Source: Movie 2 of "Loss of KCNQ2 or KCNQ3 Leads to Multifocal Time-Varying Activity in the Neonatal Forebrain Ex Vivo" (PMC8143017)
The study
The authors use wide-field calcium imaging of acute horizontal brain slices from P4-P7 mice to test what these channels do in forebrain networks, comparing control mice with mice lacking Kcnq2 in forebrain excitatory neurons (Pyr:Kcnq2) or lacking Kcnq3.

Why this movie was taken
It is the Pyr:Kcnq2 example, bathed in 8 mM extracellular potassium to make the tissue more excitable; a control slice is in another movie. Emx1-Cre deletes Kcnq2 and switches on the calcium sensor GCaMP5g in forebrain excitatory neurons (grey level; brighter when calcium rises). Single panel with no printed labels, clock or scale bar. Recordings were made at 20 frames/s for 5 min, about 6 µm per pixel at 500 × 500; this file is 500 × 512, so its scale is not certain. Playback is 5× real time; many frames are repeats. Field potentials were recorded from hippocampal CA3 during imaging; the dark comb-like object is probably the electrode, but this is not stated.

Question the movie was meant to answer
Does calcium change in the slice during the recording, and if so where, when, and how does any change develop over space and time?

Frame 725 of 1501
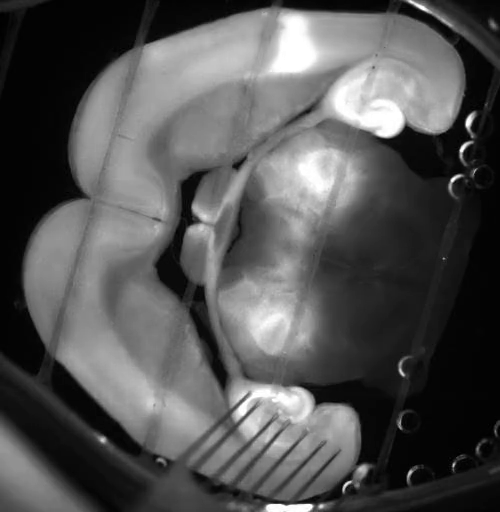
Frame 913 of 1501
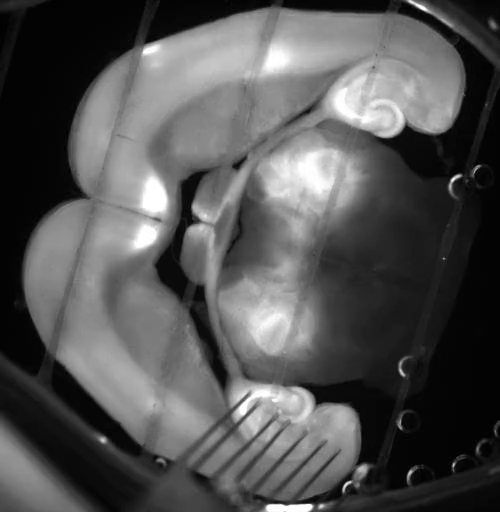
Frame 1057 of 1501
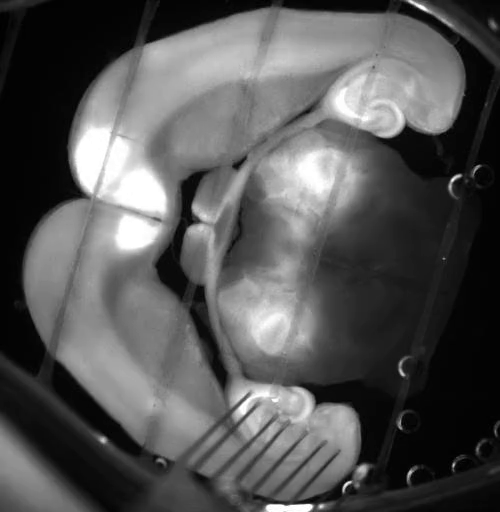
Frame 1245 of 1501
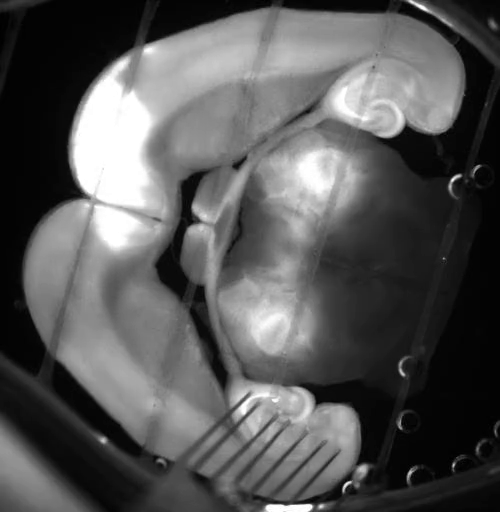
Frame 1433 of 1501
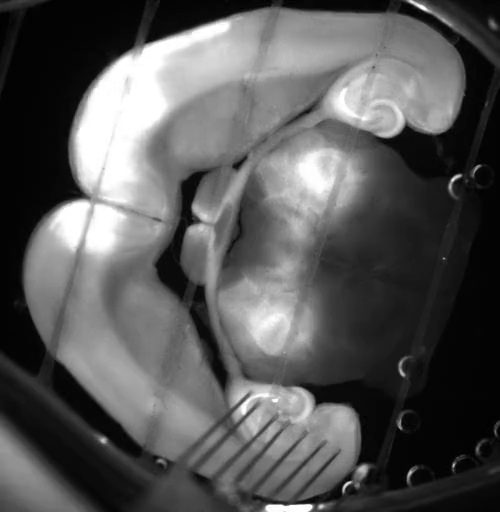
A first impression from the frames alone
Superficial cells lead in advance and also quit first; deep cells follow late and hold longest. Seen: the old band loses its superficial part and shrinks to a deep remnant (frames 772-943). The frontal event later sends superficial strips ahead, and at the end its superficial cortex dims and rebounds while the deep lateral core stays bright (frames 1415-1501). The same laminar order thus appears in two separate events. Inference: superficial cells may act as a fast but fatigable relay, while deep cells are the slow element that holds territory, possibly because of different potassium currents, recurrent wiring or extracellular space. Bath or oxygen gradients are unlikely to follow layers in a horizontal slice, but expression density could.

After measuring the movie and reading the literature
Upper cortex often leads; deep cortex lingers
In one newborn mouse brain slice whose forebrain excitatory neurons lack Kcnq2, the upper cortex lit up before the deep cortex at an edge of all three slow waves seen, but it also switched off first in only two of the three, and at the frontal pole the order was reversed.

The reader proposed that superficial cortex leads, quits first and leaves deep cortex holding the wave, in two events. The fixed order failed its test, so that comes first. In the frontal event, superficial cortex started first in 6 of 16 columns, tied in 1, was second in 4, and in 5 was the only depth active before the file ended. At the pole deep cortex started first and ended first; no column showed deep outlasting superficial cortex. In the old band superficial cortex led in only 4 of 12 columns, tied in 3, and followed in 5.

At particular edges the pattern is real. The clearest case is one the reader did not list: in the electrode hemisphere the pia flashes from about 30 s, while deep cortex follows at about 50 s. Deep onset is later in 17 of 17 neighbouring columns and deep offset in 15 of 17, including columns away from the thread. At the old band's stopping edge, surface pulses end at about 160 s and a deep hump then peaks near 180 s, but a thread crosses that site. Overall, 3 of 3 events show a superficial lead at some edge, and 2 of 3 also show the later deep offset. All are from one slice.

Superficial cortex pulses every 6-7 s, and relative pulse size falls with depth where pixels hardly clip. This is not a layer rule: the deep leading edge at the frontal pole also pulses, and saturation hides deep pulses in the core. Pulsing may mark the margin of the active territory, whichever depth that is.

Cause is untested. Movie 3, apparently the same slice with fast synapses blocked, keeps a pulsing start near the pia at one frontal site, so a fast synaptic relay is not needed there; in its medial cortex, though, pulses trail the front, and its offsets do not support the order. The Kcnq3-null movie does not repeat the order, and the control has no comparable wave. Front geometry, potassium diffusion (the authors' model) and effects at the exposed pial edge remain open.

The paper says of this movie that activity often began in upper layers and migrated deeper. Figures 2, 3 and 9 have no depth axis; Figures 4-8 were not opened because the calls ran out. The nearest other paper opened reports superficial-first engagement with later deepening in human seizures. What is left as new is small: a later deep offset at two edges, and its dependence on place.

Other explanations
1. Tilted or curved front (geometry). For: order follows the direction of spread; the frontal pole goes deep-first, deep-out-first; pulsing occurs at whichever side is the margin. Against: in the electrode hemisphere superficial starts first and ends first while deep lasts longer, which tilt alone does not give. 35%.
2. Saturation or brightness. For: deep baseline is brighter and clips, hiding pulses. Against: sub-clipping thresholds, dF/F, x=270 mostly unsaturated, dim deep sites still late, though partly under a thread. 15% as main cause; it does exaggerate the smooth plateau.
3. Fast, fatigable superficial synaptic relay (the reader's idea). For: pulses ahead of the front and earlier stop in two events. Against: pulsing lead persists under fast synaptic block; no obvious progressive run-down at x=270-290; best lags within a pulse are zero or deep ahead by 0.6-1.2 s, only 1-2 samples and prone to scatter. 10%.
4. Thread, pial edge, bath or oxygen. For: the old band stops at a thread; the pia is an exposed edge. Against: the dorsal strip and unshaded electrode-hemisphere columns lie away from threads. 15%, not excluded for the pial edge.
5. Scattered light: likely for small deep pulses; does not explain the late deep hump.

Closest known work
PMC8143017 (source; opened): same movie, upper-layer start then deeper migration. Differs: no timing by depth, no offset order, no mention of the reversed frontal pole in what I read.
PMC11183216 (opened): the nearest other paper. Human laminar recordings: outside the onset zone, discharges are supragranular at first and extend deeper; inside it, granular and infragranular. Same: superficial-first in invaded tissue, place-dependent. Differs: human discharge currents; pattern unchanged before termination. Its introduction cites mouse two-photon work with supragranular invasion then deep recruitment, and neonatal 4-AP work with deep generation and superficial propagation; those primary papers were not opened.
PMC5879108 (opened): no matching passage.
PMC4697580 and PMC4153318: search results only.
Left as new: only the later deep offset at two edges and the place-dependence within one slice.

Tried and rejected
Rejected a fixed laminar order: the test across columns came out against it. Rejected the reader's claim that the same order appears in both named events: the frontal event has no column with superficial ending first and deep outlasting it. Rejected 'superficial pulses, deep does not' as a rule: the deep edge pulses at the frontal pole. Brightness correlations within layers were inconsistent (superficial F0-onset rho +0.92 and -0.79 in the two hemispheres; F0-offset -0.32 and +0.25; deep F0-offset -0.67 and -0.55) and follow position, so they do not settle it. Pulse lags not trusted at 0.6 s sampling. Movie 3 kept in frames because its frame rate was not checked. A last literature search was refused.

